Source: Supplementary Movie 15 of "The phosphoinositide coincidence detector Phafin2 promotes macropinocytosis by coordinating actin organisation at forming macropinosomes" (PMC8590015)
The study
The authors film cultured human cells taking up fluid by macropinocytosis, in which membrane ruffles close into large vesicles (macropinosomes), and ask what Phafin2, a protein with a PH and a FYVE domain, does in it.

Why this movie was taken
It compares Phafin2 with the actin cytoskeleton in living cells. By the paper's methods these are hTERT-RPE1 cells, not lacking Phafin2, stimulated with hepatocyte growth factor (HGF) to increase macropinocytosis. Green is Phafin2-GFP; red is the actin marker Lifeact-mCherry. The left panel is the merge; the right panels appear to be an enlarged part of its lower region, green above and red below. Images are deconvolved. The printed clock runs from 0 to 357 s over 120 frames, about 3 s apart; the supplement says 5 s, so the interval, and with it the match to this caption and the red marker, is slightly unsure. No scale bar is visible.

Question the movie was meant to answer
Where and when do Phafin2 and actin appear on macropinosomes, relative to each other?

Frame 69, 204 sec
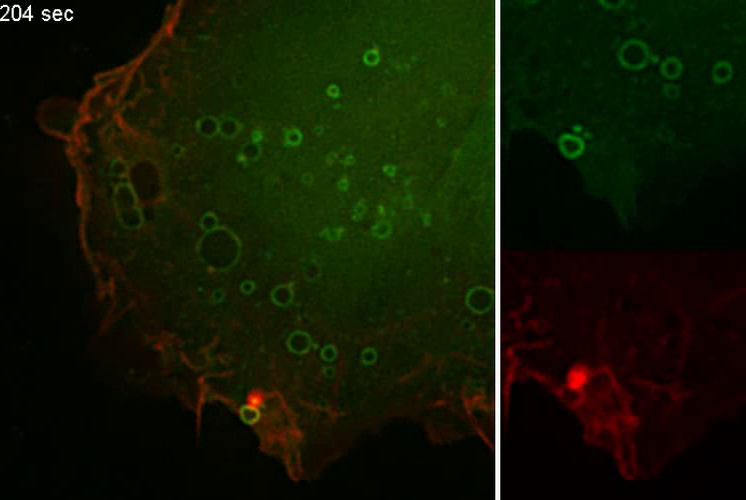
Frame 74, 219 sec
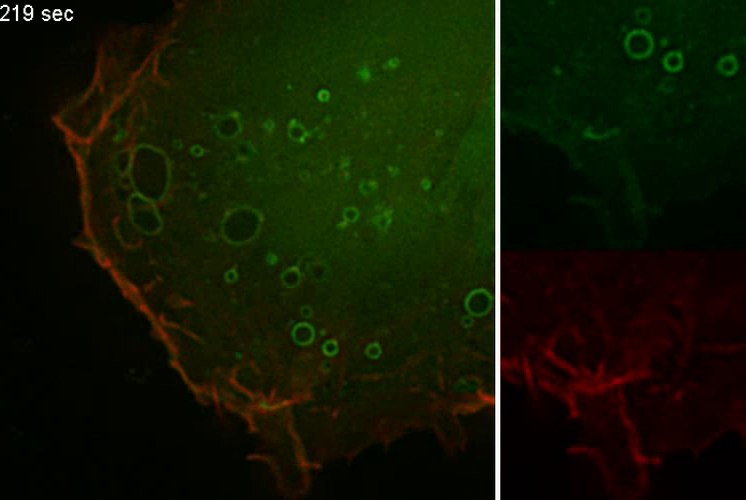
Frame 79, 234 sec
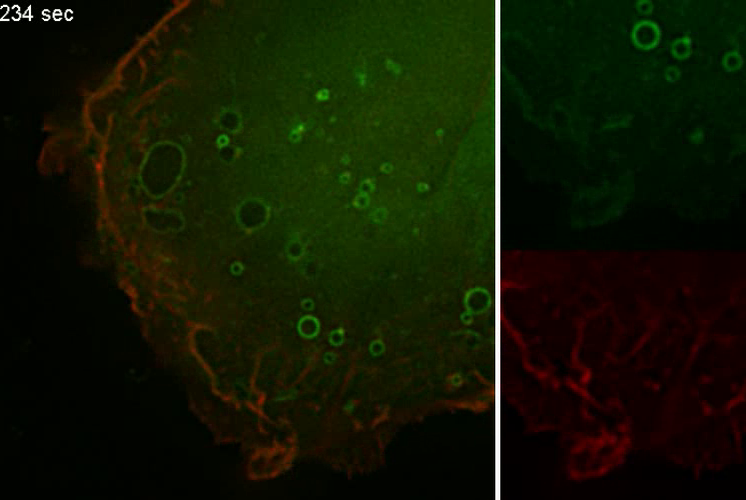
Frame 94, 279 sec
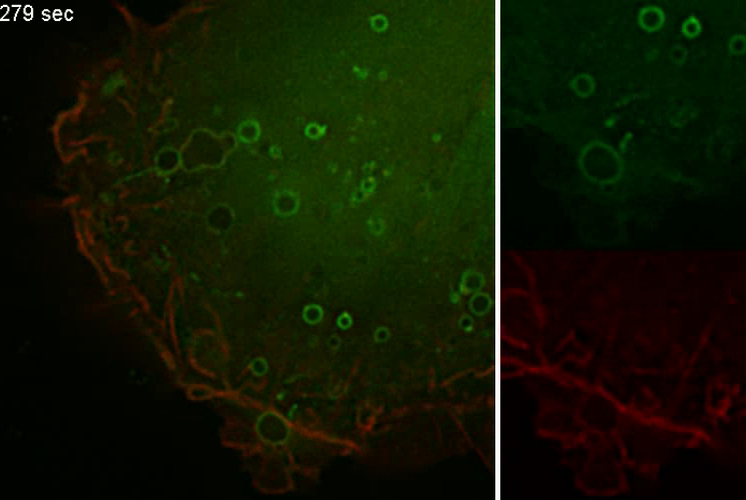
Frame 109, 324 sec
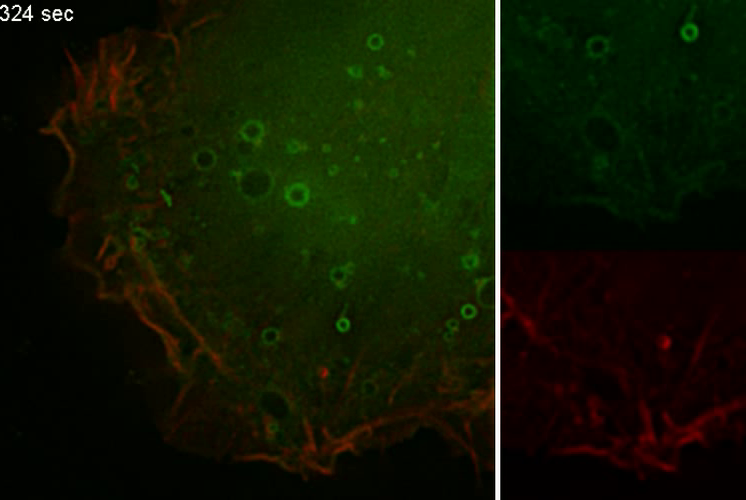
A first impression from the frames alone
Coat loss coincides with passage through a narrow neck, suggesting position rather than age ends the first Phafin2 phase. Seen: a flattened vesicle pushes out a rounded front lobe at 258-261 s and is through by 264 s, leaving Phafin2 and actin at the neck. The large lobed vesicle does the same at 294-303 s, with a thinner coat on the front lobe and both coats gone by about 309 s. A two-lobed pinch followed by loss of both markers was also noted at 84-93 s. Inference: clearing the cortex, or leaving the coated membrane behind at the neck, may terminate the early Phafin2/actin state. The large vesicle stayed Phafin2-positive for tens of seconds until it passed, which a fixed timer would not predict. The published account of two Phafin2 phases does not by itself explain front-to-rear asymmetry in coat loss.

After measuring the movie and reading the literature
Vesicles lose their coat while squeezing through gaps
Three of five freshly swallowed vesicles followed in one cell lost Phafin2 and actin around a narrow squeeze, as the paper already reports using what appears to be one of these same vesicles, while two lost both with no squeeze visible in the imaged plane.

Untested first: whether passage causes coat loss cannot be decided here. There is one focal plane, five hand-picked vesicles in one cell, and no experiment trapping vesicles.

Newly swallowed vesicles in this cell are wrapped in actin and Phafin2, then lose both. The first reader saw loss coincide with squeezing through a neck and proposed that position, not age, ends the first Phafin2 phase.

The squeezing is real in 3 of 5 vesicles. One pushes out a nearly bare lobe, leaving actin at the neck, its Phafin2 ring falling from 19.7 to 2-3 units. A larger one divides into a bright rear and a dimmer front, mainly in actin; its front keeps Phafin2 for a frame or two before fading. The third bulges towards the cell edge and the escaping lobe briefly keeps its Phafin2.

This is the paper's own result. It says vesicles are squeezed through gaps, leave the actin coat behind and directly afterwards lose the first Phafin2 localization. Fig. 6h appears to show the first vesicle, and Movie 16 is an enlarged crop of this cell. One vesicle in a different cell with Filamin A behaves the same way, as Fig. S5a suggests. The matching also indicates that the clock printed on Movie 15 runs at 3 s where 5 s is probably right.

The causal reading goes beyond the evidence. In 2 of 5 vesicles both markers fade around the whole ring with no visible neck. One sits beside the cell edge and barely moves while its coat falls from 24.5 to 9.4. The other moves mostly after loss, although about half its rounding came before. In Movie 1, one vesicle loses Phafin2 about five-fold while its membrane marker mostly holds; it drifts sideways but does not move away from the edge during the loss. It has no actin channel.

Age is not a narrow timer either: phases here last about 12 to 31 frames, and Fig. 1e already shows lifetimes from about 20 to 110 s.

A rise in Lifeact precedes loss in all five, but similar, smaller pulses occur earlier without loss in three of them, so I do not propose it as a trigger.

The best-supported view, for these vesicles only, is that Phafin2 and actin leave at one maturation step that squeezing often accompanies. Lipid turnover as the switch is the authors' model. What is left as new is small: loss without a visible neck in a few vesicles, to be checked in 3D.

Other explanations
1. Passage or position ends the first phase (about 25% as a general rule). For: 3 of 5 here, 1 of 1 in Movie 17, the paper's own statement, and its Fig. S5a in wild-type cells. Against: D, E and the Movie 1 vesicle; C bulges outward; A dips slightly before its lobe is seen.
2. Narrow age timer (about 5%). Fig. 1e, n = 142, shows lifetimes spread over about 20-110 s; here 12 to 31 frames. A variable chemical clock fits the best explanation.
3. Coat left behind on the rear membrane. For actin: 3 of 3 necked vesicles show less R on the front lobe or actin at the neck. For Phafin2: weak, since the escaping lobes of B and C first carry Phafin2.
4. Focus, bleaching or display artefact (about 5%). Lumens stay sharp, Phafin2 later returns on D and E, the membrane marker holds in Movie 1.

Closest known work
PMC8590015 (opened): nearest, the source paper; same finding, order and apparently the same vesicle. Left over: a minority of tracked vesicles (2 of 5 here, 1 in Movie 1) with no visible neck. PMC8325962 (opened): same group; confirms two Phafin2 phases in RPE-1 cells, JIP4 joining only in the second; passages read do not address passage. PMC8236918, CYRI-A (abstract only): another transient protein on new macropinosomes. PMC5469940, myosin VI (abstract only): endosome position at the cortex linked to maturation lipid, on different endosomes.

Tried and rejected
Against my own reading: E was half rounded before loss and the Movie 1 vesicle drifts; both earlier statements are corrected. A Lifeact rise as the shared trigger: withdrawn, earlier pulses occur without loss. Narrow timer: rejected (and lengths above). Focus, bleaching, repeated frames: checked. Movie 16 as a replicate: rejected, same cell. Movie 5: no red channel, not scored. Failed masks: A f86, front lobe of A f87, B f87-91, D f105-110.

